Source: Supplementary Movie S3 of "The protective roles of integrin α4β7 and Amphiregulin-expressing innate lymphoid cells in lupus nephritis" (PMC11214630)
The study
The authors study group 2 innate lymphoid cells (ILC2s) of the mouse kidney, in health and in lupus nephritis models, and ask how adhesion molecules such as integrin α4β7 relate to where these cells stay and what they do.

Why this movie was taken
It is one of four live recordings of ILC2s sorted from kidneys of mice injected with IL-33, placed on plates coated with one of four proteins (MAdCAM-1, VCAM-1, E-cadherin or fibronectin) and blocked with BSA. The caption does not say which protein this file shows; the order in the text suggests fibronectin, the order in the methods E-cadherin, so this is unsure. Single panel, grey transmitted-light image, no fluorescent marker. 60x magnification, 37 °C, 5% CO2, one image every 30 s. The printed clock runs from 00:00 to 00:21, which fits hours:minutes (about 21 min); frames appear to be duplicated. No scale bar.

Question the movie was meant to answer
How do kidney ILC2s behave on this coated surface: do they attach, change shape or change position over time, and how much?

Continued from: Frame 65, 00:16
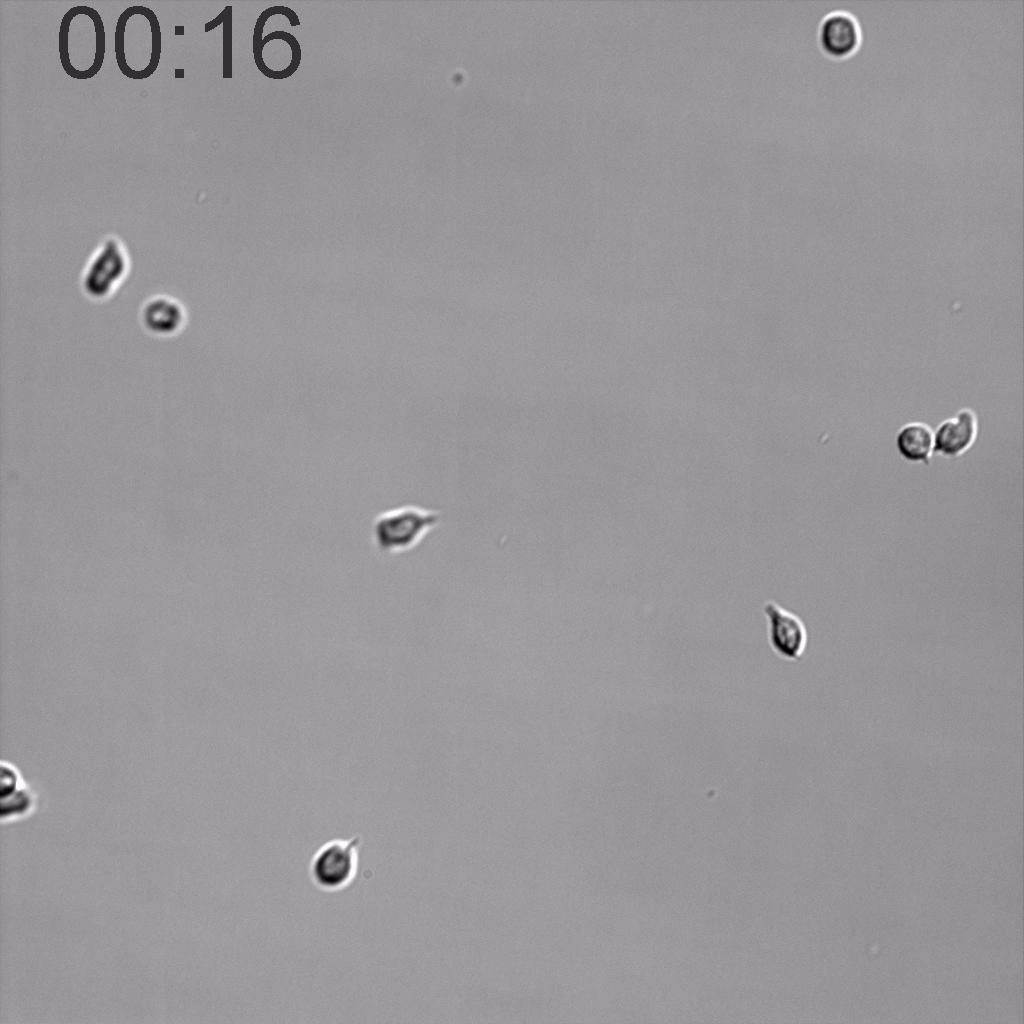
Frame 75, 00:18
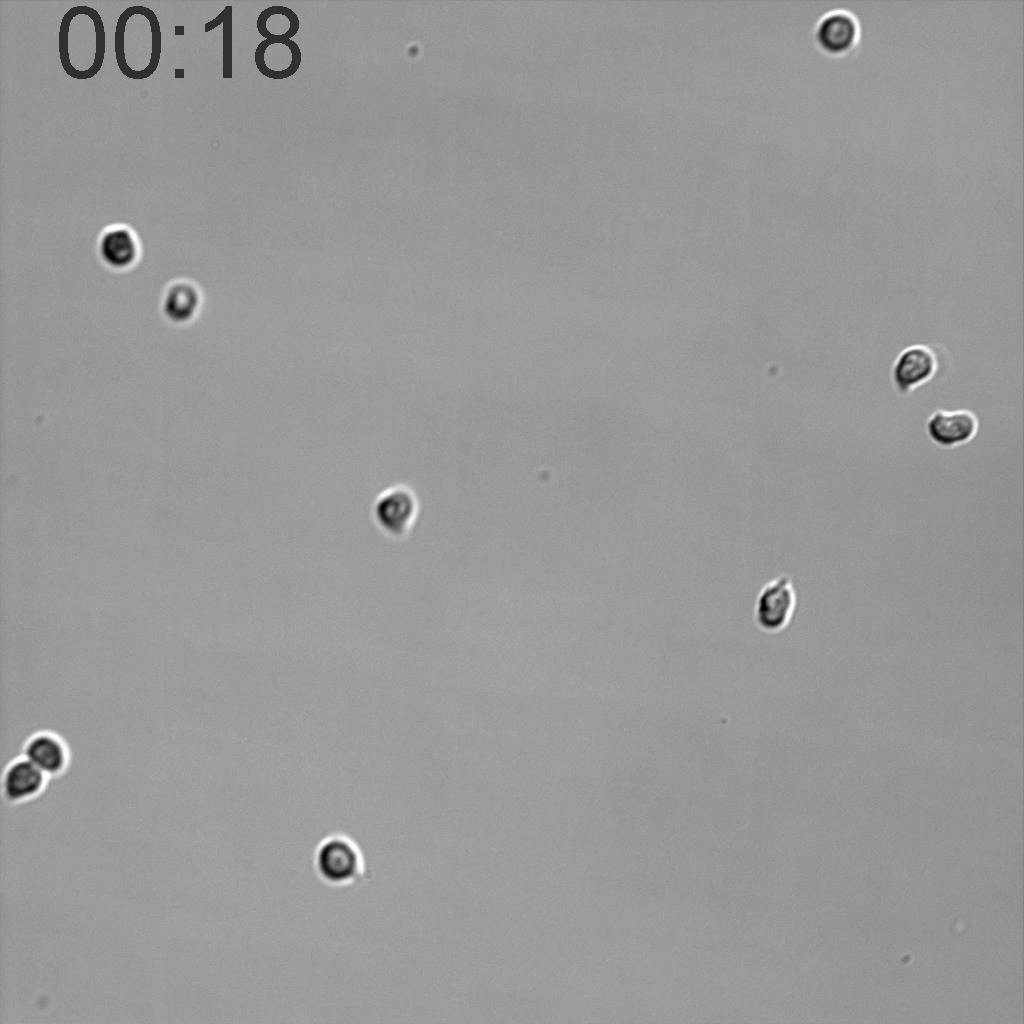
The ILC2s mostly remodel in place, but one shows a plausible crawling step as it leaves a partner. Of the touching right-hand cells, the initially round one drew into a spindle, put out a faint ragged projection on the side facing the drift, and compacted. In the last 30 s it jumped over a diameter that way, ending with a tapered rear and a faint veil ahead. Its partner and a nearby particle moved much less, so protrusion followed by rear release fits better than flow alone. The partner re-formed its knob, kept it about a minute, then absorbed it.

The central cell absorbed its tail, rounded, briefly became lobed, then tapered elsewhere while shifting half a diameter; its tail did not lead to sustained crawling. The lowest cell reshaped almost without travel, probably anchored.

The left cell rounded up and moved about 0.6 diameter alongside its round neighbour, so carriage is likely. The original pair came back fully into view, still touching. Part of that sideways motion is shared with these two cells, so my case for pair-generated force weakens.

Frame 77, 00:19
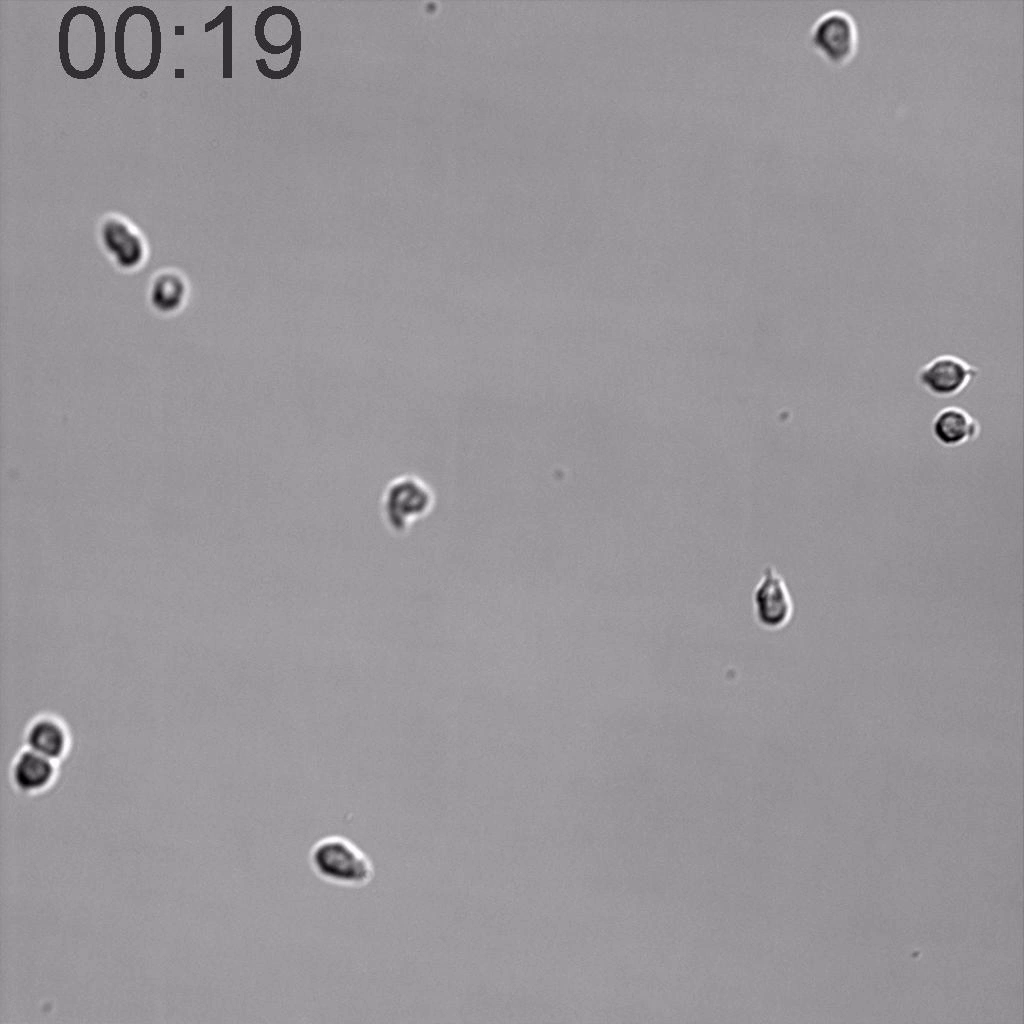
The ILC2s keep remodelling around mostly held bodies, but the cell that left its right-hand partner gives further support for crawling. It moved about three quarters of a diameter sideways and slightly against the drift, toward the side that carried its faint veil, and now has two pointed ends with a fine spike ahead. Its partner stayed put, rounding up with a small knob, and most particles shifted less in that direction. The step also brought the two cells closer again, so their separation was not lasting.

The lowest cell grew a broad taper with a ragged tip where it had borne a fine spike, probably actin-driven protrusion from that site. The lower right cell drew out a thin tip. Neither travelled much, consistent with anchorage.

The central cell curled into a hook and shifted about a third of a diameter, much like a nearby particle, so carriage remains possible. The pair rotated while keeping contact, favouring real adhesion over chance touching. The left cell became two-lobed without travelling far.

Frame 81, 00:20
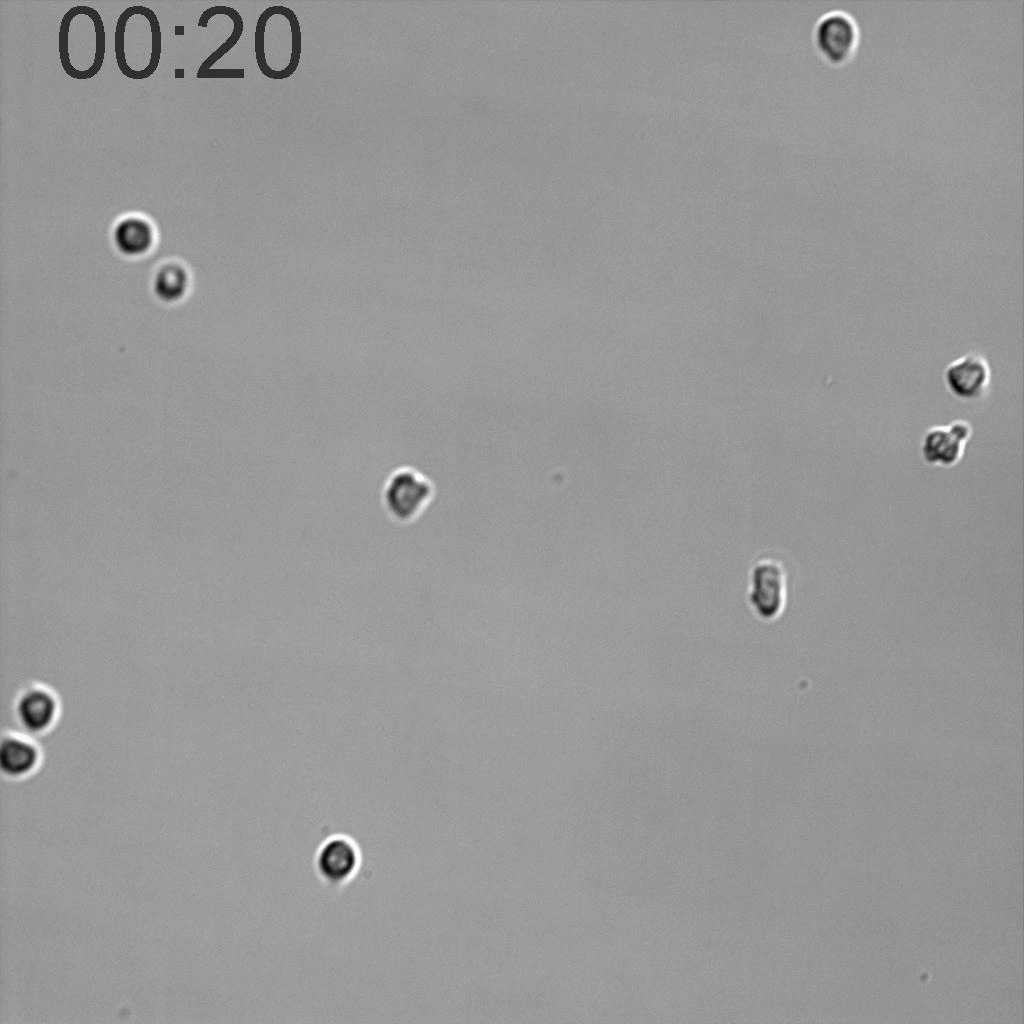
The ILC2s keep protruding and contracting, while two contacts loosen. The right-hand cells moved apart by about half a diameter each, in roughly opposite directions. The upper one swelled its leading spike into a bud, then gathered its body into that side, although particles also shifted that way. Its partner re-formed a knob on a narrow neck and moved away from it, opposing the particles' sideways motion. Carriage explains this poorly, so another brief crawling step with a contracted rear is more likely.

The original pair held together for 30 s, then their rounded bodies separated. Their halos still meet, so a thin tether could persist, but the adhesion I favoured is weak or reversible.

The lowest cell withdrew its broad taper and became spherical within 30 s, almost in place, so that protrusion was not stably anchored. The lower right cell replaced its thin tip with a side projection, then a blunt rod with a faint veil, probably a lamella. The left cell rounded up, and the central cell closed its hook with little travel.

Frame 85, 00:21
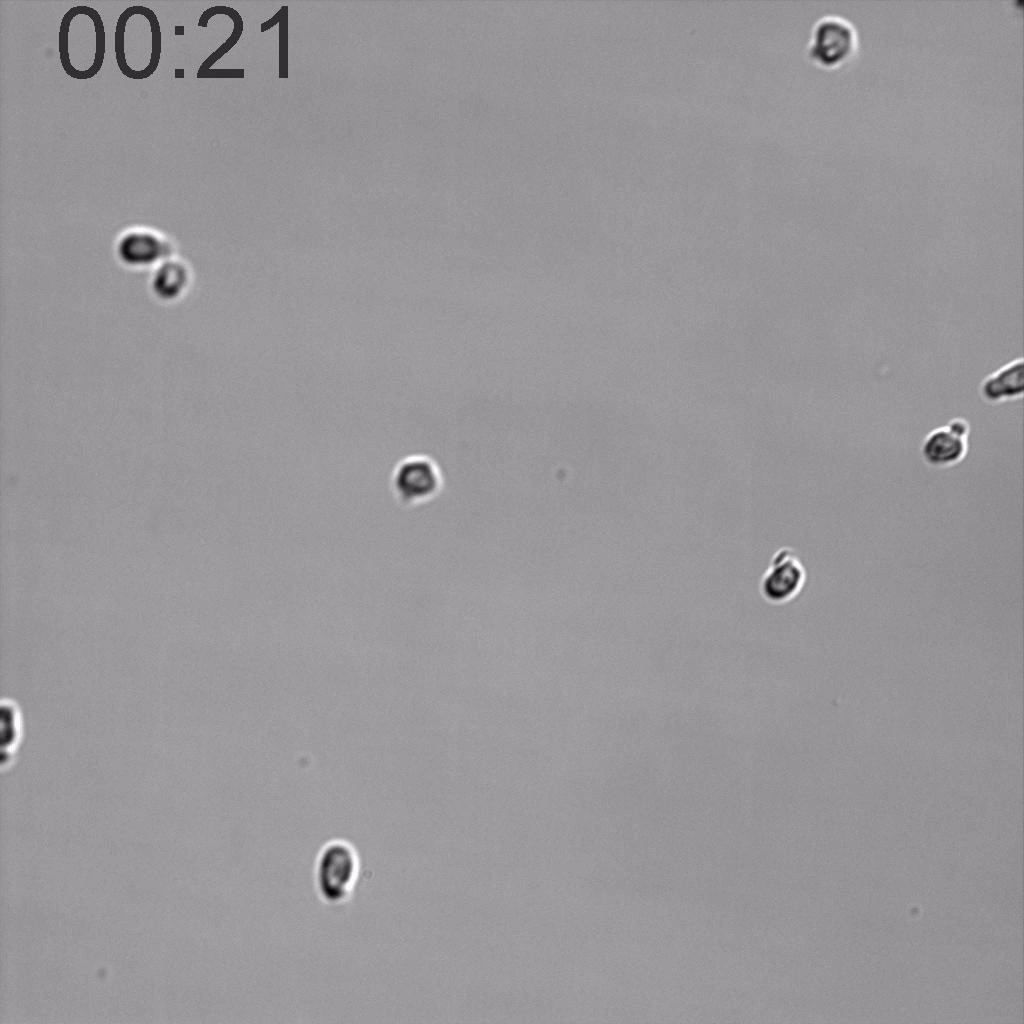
The ILC2s keep reshaping quickly to the end over weak, reversible attachments; none has spread stably, although several now travel far less than at the start. The upper right-hand cell rounded up, then stretched into a tapered body, moving about a diameter sideways until it partly left view. A narrow trailing end fits crawling, but some particles also shifted that way. Its partner extended a narrow arm toward it and within 30 s drew it back into a knob, barely moving, probably by myosin contraction.

The original pair re-formed a narrow bridge as both cells elongated, so last note's separation was not final. They then shifted nearly a diameter out of view, opposite to the right-hand cell, which one uniform current cannot explain. The left cell became oval and met its neighbour, against most particles' drift, possibly by active movement.

The lowest cell pushed out a ragged lobe, then smoothed into an oval almost in place. The cell that landed last also held its position, with a more irregular outline. The lower right cell lost its veil, so that lamella did not last, and now bears a folded bud. The central cell rounded while shifting half a diameter with the drift.

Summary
Kidney ILC2s activated by IL-33 are lymphocytes whose shape reflects a contest between actin protrusion and myosin-driven cortical tension. Integrins, where bound, would link that cortex to the coat. Throughout, the cells pushed out lobes, spikes and tapers and erased them, often within 30 s, but none spread stably.

Travel came from several sources. From 00:00 to 00:04, most cells and loose particles shifted the same way, and suspended cells crossed five to six diameters in 30 s around 00:05 and 00:12, so flow carried much of this movement. Some paths did not fit carriage alone. The right-hand cell went almost three diameters across and against the drift by 00:07, came back about 1.5 with reversed polarity by 00:10, and left a touching partner by 00:18; the central cell crept about two diameters sideways from 00:10 to 00:16. Brief crawling is probable in both. Meanwhile the lowest cell reshaped almost in place from 00:10. Typical cell displacement per 30 s fell from about 0.4 diameter in the first five minutes to under 0.2 in the last five.

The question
The movie answers partly. Shape change is clear: the central cell was lobed at 00:00, dome-shaped at 00:04, round at 00:10, tailed at 00:16 and nearly round at 00:21. Attachment is weak or reversible for most cells; the lowest cell's near-fixed position from 00:10 best supports anchorage, but rounded outlines show no firm spreading. Position changed by several diameters in many cells, yet shared particle drift prevents treating this as migration speed. The right-hand cell's fastest run, about 1.5 diameters per minute, would be roughly 12–15 µm/min if the cell is 8–10 µm wide, above mean ILC2 speeds of about 2–6 µm/min reported in mouse tissue [PMC8415880], so a short burst or some carriage is likely. In two sister recordings (S1 and S2) typical steps are small from the start, so the early travel here may reflect residual flow as much as the coat. Without the coat's identity or a BSA-only control, no ligand-specific conclusion follows.

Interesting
First, arrest without spreading. The lowest cell entered around 00:04, travelled about four diameters by 00:10, then stayed within half of one until 00:21 while still reshaping. The cell that landed around 00:12 stopped within about a minute and then kept to about a third of a diameter, mostly round. Particles still travelled several diameters until about 00:16, which favours small adhesive patches that leave the cortex free, but a particle settled near the central cell also stayed still at the end, so slow fluid at the plate contributes. The arrest is certain, its cause is not. Interference-reflection or TIRF imaging, a calibrated flow and integrin-blocking antibodies would test this.

Second, cells formed reversible contacts: the original pair separated near 00:20 and re-formed a bridge by 00:21, the right-hand cells met and parted, and the left neighbours met at the end. Homotypic adhesion is possible (moderate confidence for the pair, low for the others). Membrane labelling, LFA-1/ICAM-1 blockade and comparison with randomly drifting beads would help.

Third, polarity often turned over with little travel, as in the lowest and lower right cells after 00:16, whereas the right-hand and central cells sometimes moved with a knob or tail behind. Actin and myosin may cycle without enough traction to stabilise a front, except in brief episodes, a moderately confident guess. Imaging F-actin and myosin, inhibiting ROCK or Arp2/3, and adding confinement or chemokine would test it.

